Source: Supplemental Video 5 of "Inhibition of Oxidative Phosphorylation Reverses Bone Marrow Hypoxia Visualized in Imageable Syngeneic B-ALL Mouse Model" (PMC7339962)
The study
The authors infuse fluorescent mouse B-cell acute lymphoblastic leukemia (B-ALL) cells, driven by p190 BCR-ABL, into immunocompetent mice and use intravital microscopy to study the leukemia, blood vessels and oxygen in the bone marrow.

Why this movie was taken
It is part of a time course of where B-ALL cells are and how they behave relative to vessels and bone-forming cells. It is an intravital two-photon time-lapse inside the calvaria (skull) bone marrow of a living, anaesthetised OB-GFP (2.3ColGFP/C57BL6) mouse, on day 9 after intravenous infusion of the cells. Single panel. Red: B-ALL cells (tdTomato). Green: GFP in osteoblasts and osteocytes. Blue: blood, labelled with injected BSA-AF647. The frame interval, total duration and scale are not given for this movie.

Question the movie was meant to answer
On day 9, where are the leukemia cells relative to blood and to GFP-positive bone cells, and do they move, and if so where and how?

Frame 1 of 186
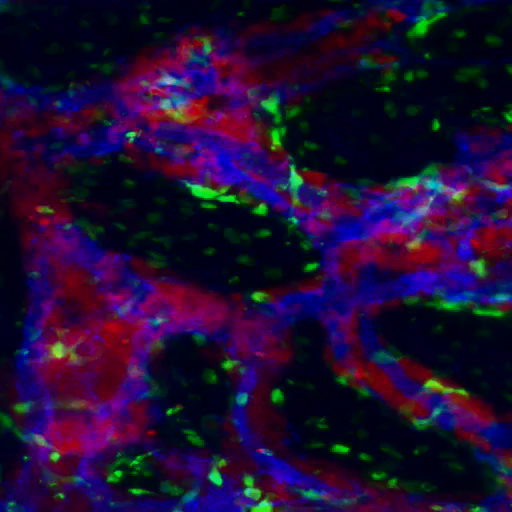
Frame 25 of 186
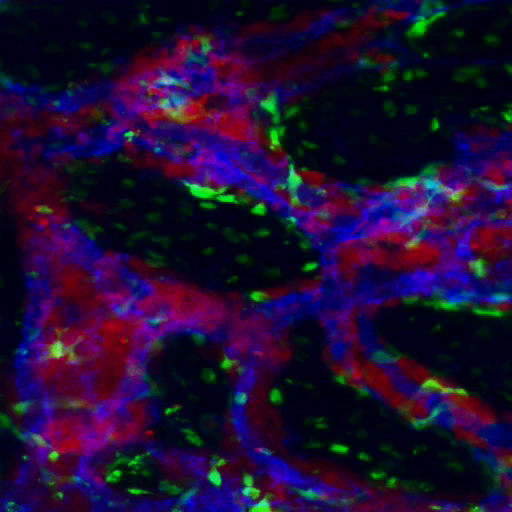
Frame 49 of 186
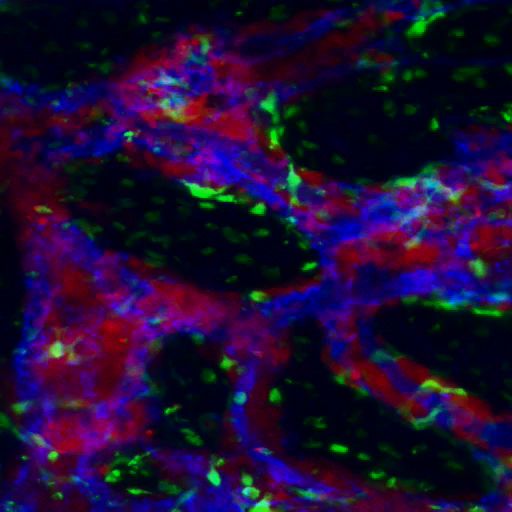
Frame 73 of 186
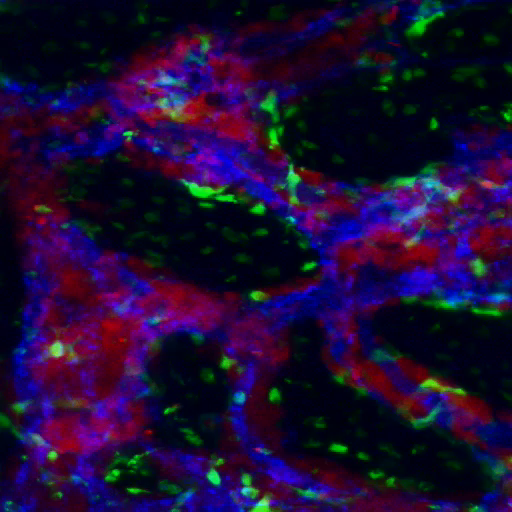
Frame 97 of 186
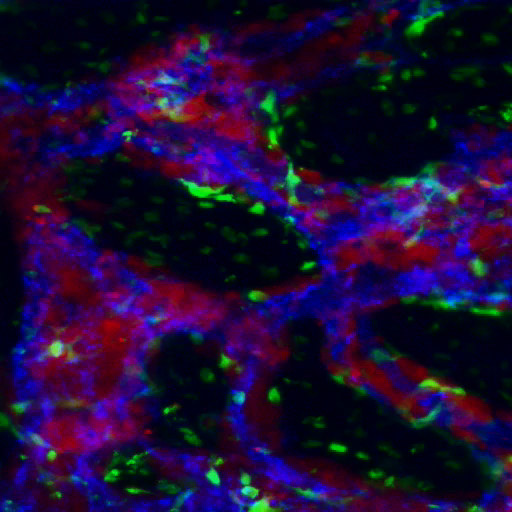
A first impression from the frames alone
Two vessel types handle albumin differently: sinusoids turn punctate, the sleeve vessel stays smooth and dims. Seen: the BSA tracer starts as fairly smooth vessel filling and breaks up into many small bright dots along the sinusoids, while the vessel between the sleeves stays smooth and loses signal. Earlier measurement put the dots at about 410 early and 640 late, with that vessel down by about a quarter. Known: marrow sinusoidal endothelium and nearby macrophages take up plasma proteins. Inference: albumin is being captured at sinusoid walls while plasma is cleared. Microthrombi, tracer aggregation, uptake by circulating phagocytes, or damage from repeated imaging are alternatives. The split within one field makes a focus or detector explanation unlikely.

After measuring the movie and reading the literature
Blood dye collects along marrow vessels but not everywhere
In the skull marrow of one leukemic mouse, a fluorescent blood protein collected as bright spots along most vessels while a few smooth stretches, including one wrapped in leukemia cells, only faded, which fits the known uptake of proteins by marrow sinusoids but was not tested with cell markers.

Which cell holds the dye, whether it is internalised, and whether the smooth vessel is arterial cannot be tested here: there are no markers, no inert co-tracer and no leukemia-free time-lapse. The split between two vessel kinds also did not repeat cleanly in the only other time-lapse. What follows is one field in one mouse.

In this leukemic skull marrow, labelled albumin first fills vessels fairly evenly, then becomes spotted along most of them, while a smooth vessel ensheathed by leukemia fades. The movie holds about 31 true time points. Counting all vessel blocks chosen from the first images, 249 of 311 gain tracer, 210 of these becoming more spotted; 36 lose tracer, 31 without becoming more spotted. Falling blocks cluster beyond chance. When blocks are classed on half the time points and read on the other half, contrast rises 56% in rising blocks and 3% in falling ones. Constant green contrast and flat green and red under the spots argue against focus and bleed-through.

The first reader's geography needs correcting. Fading also follows an arch in the upper wide cavity and the central junction, while a thin vessel in the same narrow channel accumulates tracer (+177%). Fading is about 19%, and bleaching may share in it, since red and bone background fall too.

Spots hold position briefly: 77% are found again at the next time point against 7% by chance, but 32% after twenty. So they are not freely circulating, yet they are not permanent. On day 3, tracer arrives during recording: 2 spots before, 97 at first filling, 243 later, with sparse leukemia. There 39 of 109 blocks fall, but 22 of those 39 gain spots, so lumen fading and wall spots coexist within vessels. Geometry may thus explain part of the day-9 split, although the sleeve vessel showed no late bright rim at three rows.

The best explanation is retention at or beside sinusoid walls, by endothelium and perhaps macrophages. Microthrombi, aggregates and laser effects are less likely, not excluded.

The source paper uses the dye only to show blood; Figures 1, 2, 5 and 6 and the supplement contain no tracer time course. The nearest paper opened, PMC7156750, already shows calvarial sinusoids incorporating an injected ligand more than arterial endothelium does, and a review reports albumin scavenging by marrow sinusoidal endothelium (PMC8542980). New is only the live albumin series in leukemic marrow. Inert dextran with vessel and macrophage labels would decide.

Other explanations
1. Macrophages or other perivascular phagocytes as main site, about 20%: bright bars and streaks beside vessels and slow turnover of spots fit; needs markers. 
2. Geometry (large lumens cut through the middle, walls out of plane) as the reason for the smooth stretches, about 25%: the smooth central junction and Video 4, where darker lumens sit beside bright edges, fit; against it for the sleeve vessel, no late bright rim at 3 of 3 rows profiled. This rival concerns the split, not the spots. 
3. Microthrombi or tracer aggregates, about 8%: not excluded; no platelet marker. Spots at both day 3 and day 9 and continuing vessel filling are weak evidence against. 
4. Circulating tracer-laden cells, about 5%: 77% rematch at the next time point against 7% chance; slow crawling cells are not excluded. 
5. Laser damage, about 5%: patchy tracer in single-pass stacks (by eye) and equal exposure of the smooth vessel are against; no unexposed control. 
6. Focus, scaling or bleed-through as the cause, about 2%: opposite changes in one field at similar start brightness (72.7 vs 80.6), constant green contrast, flat green and red at spots. 
7. Bleaching as a contributor to the 19% fading: likely in part. Mean red falls 15% and bone background in blue falls 21 to 15, so plasma clearance is unproven. 
8. An effect of leukemia: cannot be tested; spots also occur on day 3.
Percentages for rivals overlap since 1 and 2 answer different questions.

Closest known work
Nearest: PMC7156750 (opened). Same: living mouse calvaria, injected ligand (AF488-AcLDL) incorporated in sinusoid walls, much less in arterial endothelium, with a transition zone of about 40 um between arteriole and sinusoid. Differs: AcLDL rather than albumin, vessel markers, no leukemia; I saw no time course of spots in the passages read.
PMC8542980 (review, opened by keyword): citing Qian et al. 2009 (not opened), mouse marrow sinusoidal endothelium has functional stabilin-1/-2 and takes up formaldehyde-treated albumin. Same: albumin ligand, marrow sinusoids. Differs: modified albumin, no live series. 
PMC10625979 (abstract only): oxidized albumin cleared by liver sinusoidal endothelium. PMC5598545 (opened by keyword): AML calvarial vessels, leakiness; no punctate uptake found in passages. PMC9700769 (opened, no keyword match). PMC7982081 (review, opened by keyword): marrow sinusoids, no tracer series.
Left as new: only the live build-up of BSA-AF647 spots in leukemic calvaria, and the fading leukemia-sheathed vessel next to a thin vessel that accumulates.

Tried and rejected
Low-threshold spot count: no rise (1143 to 1178). Rectangular ROIs missed the smooth arch (reported it as +7%, and part of the hub as rising), replaced by tubes. Those tubes were drawn after the difference map and so are circular; replaced as main evidence by the all-block test with split halves. The sleeve tube S1 is slightly off-centre, so profiles were added. Late-spot selection bias: early-chosen spots fade mildly (31 to 25) and number 210 against 517. Video 4 after about frame 175: all channels fall together, not interpreted. A clean smooth vessel in Video 4: looked for, not found. Eight literature searches.

